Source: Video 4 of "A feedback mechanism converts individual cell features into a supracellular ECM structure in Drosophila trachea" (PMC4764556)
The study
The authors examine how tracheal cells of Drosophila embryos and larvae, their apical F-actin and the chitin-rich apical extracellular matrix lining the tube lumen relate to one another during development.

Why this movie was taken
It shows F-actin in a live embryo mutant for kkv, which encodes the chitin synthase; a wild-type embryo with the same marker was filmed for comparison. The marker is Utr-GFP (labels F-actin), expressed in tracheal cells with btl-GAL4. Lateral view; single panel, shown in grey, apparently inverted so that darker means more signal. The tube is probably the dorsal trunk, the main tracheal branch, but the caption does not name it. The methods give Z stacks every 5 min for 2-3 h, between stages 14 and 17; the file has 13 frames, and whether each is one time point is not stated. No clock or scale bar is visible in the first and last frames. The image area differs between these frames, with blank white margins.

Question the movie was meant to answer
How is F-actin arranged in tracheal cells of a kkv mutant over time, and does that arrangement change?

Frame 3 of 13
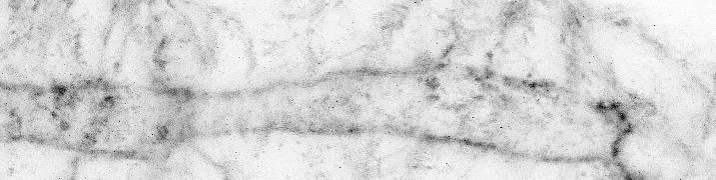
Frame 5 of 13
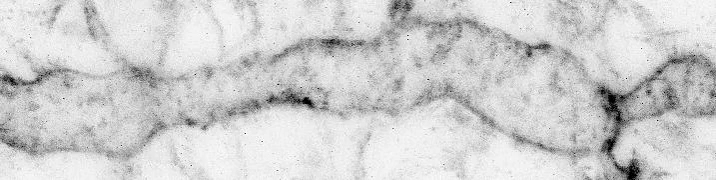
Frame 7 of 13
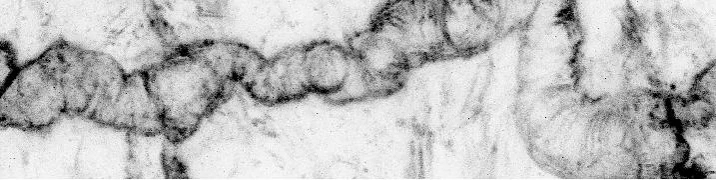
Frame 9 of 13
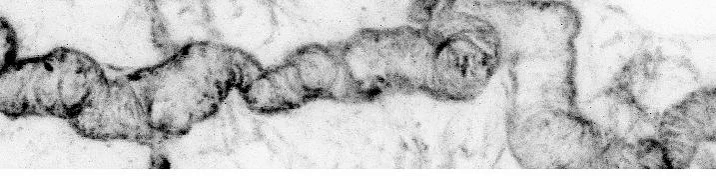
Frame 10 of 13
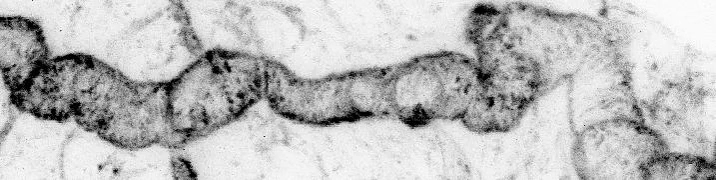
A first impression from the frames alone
Tube narrows, lengthens and breaks into bulges as cortical actin rises. Seen: through frame 5 the mutant tube dilates with fairly level F-actin. In frames 6-8 the near stretches narrow, the path between the two joints lengthens, short bulges with pinched necks appear, and actin on the tube face and walls rises strongly. Established: luminal chitin normally evens tube diameter. Inference: a tube that has lost its filament may convert girth into length when circumferential cortical tension rises. Tension-driven pearling would give narrowed necks, whereas simple buckling of a tube that is too long should bend it without pinching. Overlap of folded wall could add to the apparent actin increase, and embryo movement could add to the bending.

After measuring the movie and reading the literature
Chitin-less fly airway widens, then narrows and crumples
In the one available movie of a fly embryo that cannot make chitin, the main airway first widens and then, in all three stretches measured, becomes narrower while it bends into a lumpy coil and its actin rises, but the cause was not tested and the change looks more sudden than it was because time points appear to be missing.

What could not be tested comes first. There is one movie of this mutant, no depth, no myosin marker and no contractility block, so the cause stays open.

The tube is the embryonic airway of a fly that cannot make chitin. Normally a chitin filament fills the lumen while the tube widens, and actin rings later mark where cuticle ridges form. The first reader saw the mutant tube widen, then narrow, lengthen and bulge as actin rose, and proposed that wall tension squeezes girth into length.

Widening followed by narrowing is seen in 3 of 3 stretches of this one embryo: from frame 5, 83 to 69 pixels before the near joint, 61 to about 53-54 after it, and 91 to 63-70 in the far limb by frames 7-10. Two values go against a steady loss: 62 in the middle stretch at frame 9, and 81 in the far limb at frame 11. Length was measured in one stretch only, 262 to about 320-346. Wall actin rises from 103 to 158 between frames 5 and 7 while background and noise stay flat; frames 12-13 are rescaled.

The timing is weaker than it looks. Stamped panels of this movie, matched by eye, put frames 5 and 7 36 minutes apart, 18 minutes per frame against 8-10 elsewhere. Time points seem to be missing exactly at the change.

The wild-type tube lengthens even more, 307 to 537 pixels, but its width rises to 78 and holds. So lengthening is normal, and keeping the width is what fails.

Most beads are circles one tube-width across inside the outline, as expected of loops in depth or tilted rings, and only one pinch is convincing. Against my view that they are overlaps, a single section of a fixed mutant shows beaded lumen profiles, though a coil cut by one plane would look the same.

I favour a tube without its inner mould losing its even width and crumpling, with the actin rise alongside. Squeezing by transient rings remains possible: the timing fits, and length times width changes little. Beads smoothing out while total actin climbs speaks against it, unless the rings alone carry the tension.

The source paper prints the shapes in Fig. 6I-L but comments only on rings forming and dissolving. Constricted, dilated and overlong tubes in chitin mutants are established, and a pearling pattern in this mutant is credited to Hannezo et al. 2015, which I could not open. What is left is the live order of events in one embryo.

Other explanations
1. Wall tension turns girth into length and pearls the tube (first reader), about 20%. For: narrowing in 3 of 3 stretches falls in the same 36-min window as the actin rise; the authors see transient actin rings then; length x width changes little in the near stretch (15.9k f5, 19.0k f7, 17.1k f11); beaded profiles in Fig. 10 supplement 1D; the far limb partly re-widens by f11, when the authors say rings are going. Against: only one robust neck; beads smooth out by f10-12 while total actin still rises; the near and front stretches do not re-widen; no myosin or z.
2. Projection, tilt or embryo movement accounts for most of it, about 12%. For: joint spacing changes, folds out of plane, missing time points. Against: tilt shortens a round tube but does not narrow it, and narrowing is in 3 of 3 stretches.
3. Loss of lumen liquid or pressure, so the tube deflates and wrinkles, about 8%. For: wrinkled wall in f7-8; width falls in all three stretches. Against: the near-stretch volume proxy does not clearly fall (969k f5, 1085k f7, 907k f11); length of the other two stretches was not measured, so their volume is unknown.

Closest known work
Nearest opened: PMC3691276. It states that mutations in chitin biogenesis and assembly give locally constricted and dilated tubes and overelongated branches by the end of embryogenesis, citing earlier work. Same: constrictions, dilations, extra length. Left as new: the live order, widening first and narrowing later as actin rises, in one embryo.
PMC10597583 (opened): summarises Hannezo et al. 2015 as kkv1 having tube dilation defects and an aberrant pearling pattern from zero friction with the matrix. Same: mutant and pearling. I could not tell whether actin pattern or tube shape is meant.
Hannezo et al. 2015, tried as PMC4507253 (id from memory): not in the open collection, not read; the most likely place for this result. Dong et al. 2014 not read either.
PMC10808230 (opened): cortical actin in a chitin-deficient mutant gathers into an unstable condensate; differs, no mutant tube shape change in the passages read.
PMC6176944 (abstract only): reduced luminal matrix, moderately over-elongated tubes.
PMC4764556 (source, opened).

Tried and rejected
Global gain as the cause of the actin rise in f5-11: rejected, but it affects f12-13. Abrupt change between f6 and f7: downgraded, 18 min per frame in f5-7. Regular pearling: not supported in the movie, one robust neck. Lengthening as mutant-specific: rejected, wild type lengthens more. My first draft called the narrowing mild and did not measure two stretches; measuring them strengthened it, and Fig. 10 supplement 1D weakened my view that beads are only overlaps. Measurements against a steady narrowing: near stretch back to 62 at f9; far limb back to 81 at f11. A frame-correlation gap test failed on a software error and is not used.

